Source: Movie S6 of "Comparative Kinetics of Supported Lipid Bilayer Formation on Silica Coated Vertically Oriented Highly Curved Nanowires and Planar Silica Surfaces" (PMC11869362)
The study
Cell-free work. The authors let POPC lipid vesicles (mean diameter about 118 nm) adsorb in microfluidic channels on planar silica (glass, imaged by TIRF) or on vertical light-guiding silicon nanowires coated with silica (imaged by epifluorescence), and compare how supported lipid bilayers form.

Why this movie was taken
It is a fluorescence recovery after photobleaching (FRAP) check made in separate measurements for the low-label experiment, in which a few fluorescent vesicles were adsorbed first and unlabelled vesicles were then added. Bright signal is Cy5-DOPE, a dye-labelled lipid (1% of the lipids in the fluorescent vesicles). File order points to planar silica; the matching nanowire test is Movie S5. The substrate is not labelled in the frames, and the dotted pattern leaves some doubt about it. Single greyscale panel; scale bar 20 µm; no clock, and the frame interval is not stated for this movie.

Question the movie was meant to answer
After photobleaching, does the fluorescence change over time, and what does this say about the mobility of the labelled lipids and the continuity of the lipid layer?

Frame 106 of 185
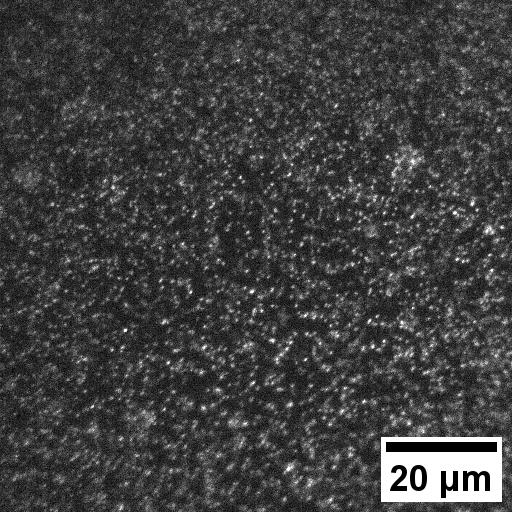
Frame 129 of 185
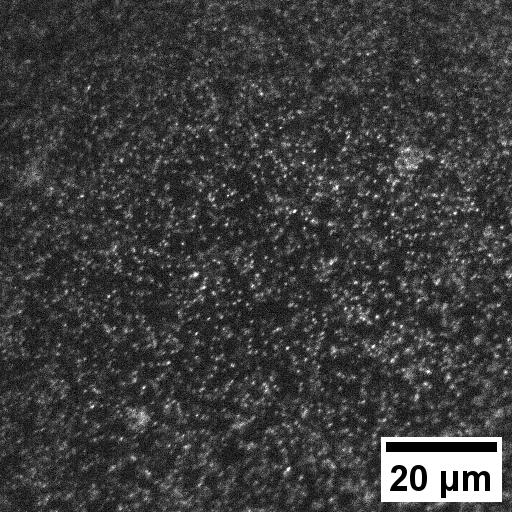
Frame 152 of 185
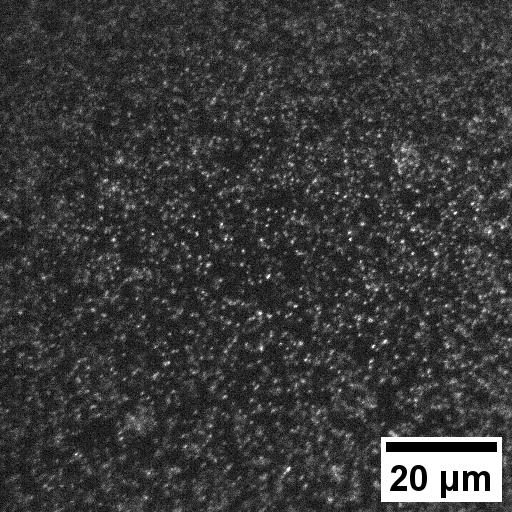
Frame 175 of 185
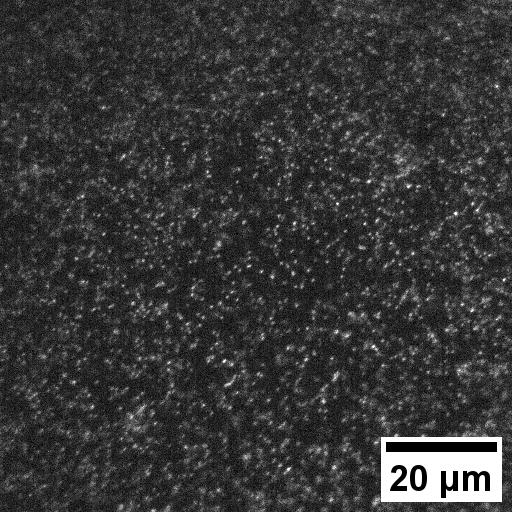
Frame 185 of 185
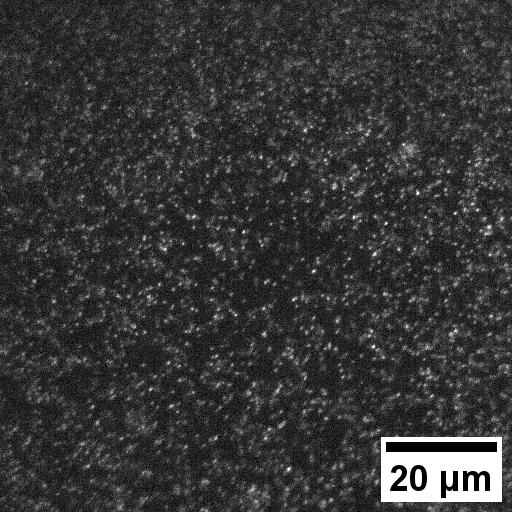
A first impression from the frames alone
A small patch gains contrast while the rest of the film fades. From the notes' measurements: a patch about 2 µm wide inside the bleached spot rises to about three times the brightness of nearby film by the end, while whole-field signal falls to about a third. Inference: the bleach killed the original label here, so the contrast needs live lipid to arrive and stay, or a new object to land. Possibilities are a membrane bud, a hemifused vesicle exchanging slowly with the sheet, a second layer filling through a narrow neck, or a late vesicle. Slow filling through a neck would explain a gradual rise and would mean that membrane outside the plane is connected to the bilayer. This contrasts with the pinned sites in the same zone, which do not refill.

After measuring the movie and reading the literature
A small membrane spot refills, flickers and outshines film
In one bleached area of an artificial membrane, one 2-micrometre spot (1 of 5 bright discs in the movie) refilled with a few moving dye-labelled lipids and late on, in two bursts, reached about three times the signal of the surrounding film.

What cannot be tested comes first: nothing in these frames measures height, layer number or a neck, and there is one patch in one movie. The structure is therefore inferred.

The movie follows dye-lipids re-entering a bleached hole in a supported bilayer. So few lipids are labelled that the film looks like shifting speckle. Averaging frames leaves what stays put: many pinned points, four brighter discs outside the bleach and one smaller disc inside it, 2 µm wide and 6.9 µm from the bleach centre. This is the reader's patch, and the reader's numbers hold. It ends about 3.0 times brighter than its surroundings while whole-field signal drops to one third. None of 490 clean sheet sites matches its late excess or its gain.

The account needs changing in two ways. The patch exists long before frame 106: 0 of 490 sheet sites match its excess in frames 21-105. That excess was absent just after the bleach and returned by frames 19-40, a rise reached by 0 of 48 sites in the bleached zone. So live lipid did enter. Nor does the patch climb steadily: excess is about 16 counts until frame 132, then 44, then 16 again, then 42.

The label moves inside the disc. Frame-to-frame changes within it are about four times camera noise, and the brightest point wanders more than in a simulated static disc. Number fluctuations give about 2.5 excess dyes early and 6 late. Late flicker lasts seconds, slower than all 490 sites, although a free lipid would cross the disc in about 0.15 s. Early flicker is not special: 36 of 490 sheet sites are as slow. Restricted exchange is therefore supported only late.

I favour a small patch of extra fluid membrane, island, sac or relief. A site of fixed size exchanging within 8 s would almost never produce the late gain (P≤0.0013), but one exchanging in 50 s would in 10-28% of runs. Growth or a narrowing connection would explain it, and the late footprint is slightly wider, but the return to baseline counts against steady growth and the absolute rise is weak (p=0.056).

The gain occurs in 1 of 5 discs and none of 4 other movies shows a comparable disc. The paper gives only an averaged recovery curve and a 12% 'defect density'; its figures show no such site. Accumulation and confinement at curved sites, and fluid stacked bilayers, are known. What is left is one modest example, to be repeated with faster frames, targeted bleaching and AFM.

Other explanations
1. Chance dye density in plain bilayer: under 3%. Against: 0 of 490 clean sites match the early or the late excess. For: the site was picked by eye and late retention could be a lucky run.
2. Local-background effect only: about 10%. For: the ratio exaggerates the gain because the film fades, and the absolute rise is weak (p=0.056). Against: absolute signal does not fall while film does.
3. New vesicle or particle landing near frame 131: about 10%. For: step fits as well as ramp, and retention becomes clear only late. Against: early excess exists at the site; excess returns to its early level in frames 148-163; label moves within the disc; the sample is rinsed before FRAP.
4. Real change of the site (growth, added lamella, narrowing neck): about 20%, overlapping the main explanation. For: ratio above 2, wider footprint, slower late flicker, fast-exchange stationary model rejected. Against: return to baseline in frames 148-163; 1 of 5 discs.
5. Surface or optical feature (pit, debris, local excitation): about 10%. For: fixed place; ratios of two large discs are nearly constant. Against: a static gain cannot make the ratio move between about 1.4 and 3.8 or give slow late flicker.
Duplicate frames excluded; the fitted position moves at most about 2 px.

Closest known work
Nearest: PMC5371976 (opened, passages): labelled lipids accumulate, and single lipids show confined motion, where a supported bilayer bends over 28-55 nm radius features. Same: local excess with confined mobile lipid. Different: engineered curvature; what is left here is one accidental micrometre site refilling after bleach and then gaining signal.
PMC4584287 (opened, passages): patterned stacks of up to four fluid bilayers, each recovering in FRAP. Same: mobile extra layers. Different: charged and deliberately made; no few-dye exchange.
PMC5521307 (opened, passages): unruptured vesicles and bilayer patches as defects that slow recovery. Different: no time course of single sites.
PMC11869362 (source, opened): single-dye fluctuations in sheet and on nanowires, not at extra-membrane sites.
Searches showed no title or opening describing this; weak evidence of absence.

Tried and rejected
Smooth rise to a plateau: not seen; falls to the early level in frames 148-163. Start at frame 106: rejected. Slow exchange throughout the movie: not supported; early flicker matches sheet (36 of 490 sites as slow or slower, frames 21-105; 28 of 490, frames 21-130). Static or pinned label: rejected by the noise simulation; the first test against pinned spots was weak, since only 5 of the 15 brightest held within 0.35 px. The four large discs as replicates of the gain: rejected. From frames 20-60 to 159-185 their ratios go 2.3 to 2.5, 2.5 to 2.5, 2.6 to 2.0 and 2.0 to 1.6. Comparing flicker with sheet areas of matched size, only the disc at (239,419) also slightly exceeds the 95% level at lags 1-3; (28,175) does so only at lag 3, the others do not, so slow exchange is not general. Scale bar: a check first measured the lettering (0.21 µm/px), so its drawn circles are small.

